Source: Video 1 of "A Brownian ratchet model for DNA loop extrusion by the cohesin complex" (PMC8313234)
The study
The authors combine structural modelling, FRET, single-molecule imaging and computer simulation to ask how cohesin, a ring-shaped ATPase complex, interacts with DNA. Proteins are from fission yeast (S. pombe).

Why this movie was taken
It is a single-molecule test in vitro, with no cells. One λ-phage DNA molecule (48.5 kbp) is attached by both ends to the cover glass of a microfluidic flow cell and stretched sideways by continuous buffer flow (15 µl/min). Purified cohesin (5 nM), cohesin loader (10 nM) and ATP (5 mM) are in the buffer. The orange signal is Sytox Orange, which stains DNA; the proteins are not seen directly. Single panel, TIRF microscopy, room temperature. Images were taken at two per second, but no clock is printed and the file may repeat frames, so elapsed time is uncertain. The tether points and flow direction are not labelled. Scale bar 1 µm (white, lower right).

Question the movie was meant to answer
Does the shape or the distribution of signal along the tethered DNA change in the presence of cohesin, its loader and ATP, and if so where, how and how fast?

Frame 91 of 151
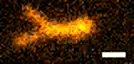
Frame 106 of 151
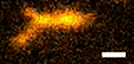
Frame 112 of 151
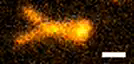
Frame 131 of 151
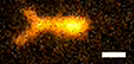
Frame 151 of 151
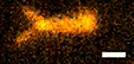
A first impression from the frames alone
The stem ends in a loop that opens while its base stays closed. Seen: at frames 116 and 129 the far stem widens to about 1 µm with a dim interior, and at frame 151 it ends in a broad transverse edge. In the same images the strands stay joined in a narrower neck at the base. Inference: two strands are free to separate beyond a localised contact. This argues against tight zipping along the full stem, which is the main bridging alternative, and for one or few contacts near the base. Slow bridging confined to the base remains possible, and moving coils averaged during exposure could mimic a fan.

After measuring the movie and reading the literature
DNA stem widens towards its free end
In one DNA molecule, the doubled stem was wider near its free end than near its base in 21 of 27 late images, but separate strands could not be resolved reliably, and simulations suggest such mild widening can occur whether or not the two strands are stuck together.

When cohesin gathers a flow-stretched DNA into a stem, does the stem's shape show whether its two strands are stuck together? The first reader thought so, from a narrow base and an open, hollow end. The decisive tests, short exposures, rotated flow and a zipped control, cannot be run on this file, and only one molecule is available.

The widening is real but modest. The far stem is wider than the base in 21 of 27 distinct late images (medians 0.78 v 0.66 um, p=0.0014) and not in 6. It was uncommon before frame 91. Width changes from image to image without memory. Frame 128/129 reaches 0.93-1.00 um, 116 reaches 0.88 and 151 only 0.80.

The dim interior does not hold up: 0.9% in 116, none in 151, and 8% in 128 with p=0.10-0.22 once correlated noise is allowed for. Only 113, not a named frame, passes an uncorrected 5% level. The test finds strands 0.5 um apart but cannot see 0.3 um, so closely spaced strands remain possible.

A likely cause is that flow-dragged DNA is slack near its free end and wanders there; tension itself was not measured. I simulated one base contact, sparse bridges and full zipping. In uniform flow the distal/base ratio was 1.09-1.18 for a loop and 1.06-1.15 for a zipped stem; in shear it was 1.06 versus 0.99-1.02. The observed 1.16 favours a loop only weakly. Simulated loop strands lay just 0.17-0.20 um apart, so a visible hole would be rare. Two results go against this simple account: 5 of 27 real images exceed 0.85 um, which no simulated image did, and real bases are also wider than simulated ones. Real opening in those images is possible but not shown.

An extruded loop remains likeliest, mainly from other work. Under the same side flow, labelled Smc5/6 sits at the stem of the loop (PMC10132971), and flow reveals loop topology in Xenopus extracts (PMC7316503). Cohesin can also bridge DNA in cis (PMC6881171), so bridging stays a fair rival.

The source paper calls this a loop. Its Figure 4A shows the broad end at 40 s and a narrow stem at 50 s; I found no width analysis or bridging control. The observation is partly confirmed, its use against zipping is undecided, and its conclusion is already known. What is new is small: width numbers for one molecule, and a warning that mild widening is a poor test for bridging.

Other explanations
1. Strands separated in an open loop, beyond tension loss. For: 5 of 27 late images exceed 0.85 um; 128/129 is flat-topped and looks hollow in Figure 4A; the observed ratio lies above the shear prediction for a zipped stem. Against: no dependable dip, and the loop model does not reach these widths either. Likely 0.3 as the cause of the wide images.
2. Fully zipped, fluttering stem. For: uniform-flow ratio 1.06-1.15 nearly meets the observed 1.16. Against: shear ratio 0.99-1.02 and no width over 0.85 um. Not excluded; likely 0.1.
3. Sparse bridges along the stem. Simulated ratio 0.98-1.13. Proteins are unseen; yeast cohesin bridges DNA in cis (PMC6881171). Likely 0.15.
4. Bridging confined to the base, or a single bridge: not distinguishable from an extruded loop by width. Not tested.
5. Colour display or copied frames. Copies were removed and luminance used; red clips but luminance continues. Unlikely to make the trend (0.05).
These rivals overlap and the numbers need not sum to one.

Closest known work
Nearest: PMC10132971 (opened). Smc5/6 on doubly tethered Sytox Orange lambda DNA under perpendicular flow makes an elongating loop, and labelled Smc5/6 stays at the stem of the loop. Same geometry and base contact; different complex; no width test in passages read.
PMC7316503 (opened): perpendicular flow reveals loop topology in Xenopus extracts. Same logic, different material.
PMC6881171 (opened): ATP- and loader-dependent cohesin bridges in cis, in optical tweezers. Supports the rival.
PMC8313234 (source, opened): calls this stem a loop and shows the wide end.
The human cohesin and condensin originals were tried under remembered ids, are not in the open collection and were not compared.
What is left as new: only the width numbers for one molecule and the simulation's warning that mild widening separates loop from zipped stem poorly.

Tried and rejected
First simulations had too large a time step and unstable bonds; they gave implausible shapes, including zipped stems over 1 um wide, and were discarded. Replacements used a capped spring and small steps; a three-fold smaller step changed extension from 2.30 to 2.46 um. The shear part of a check timed out and was redone in a check with 16 chains. The first dip null used uncorrelated noise and made 127 and 128 look significant; pixels are correlated (lag-1 0.61), and corrected nulls remove that. The simulations omit hydrodynamic coupling, excluded volume and evanescent weighting, and assume a blur of 0.36 or 0.45 um.

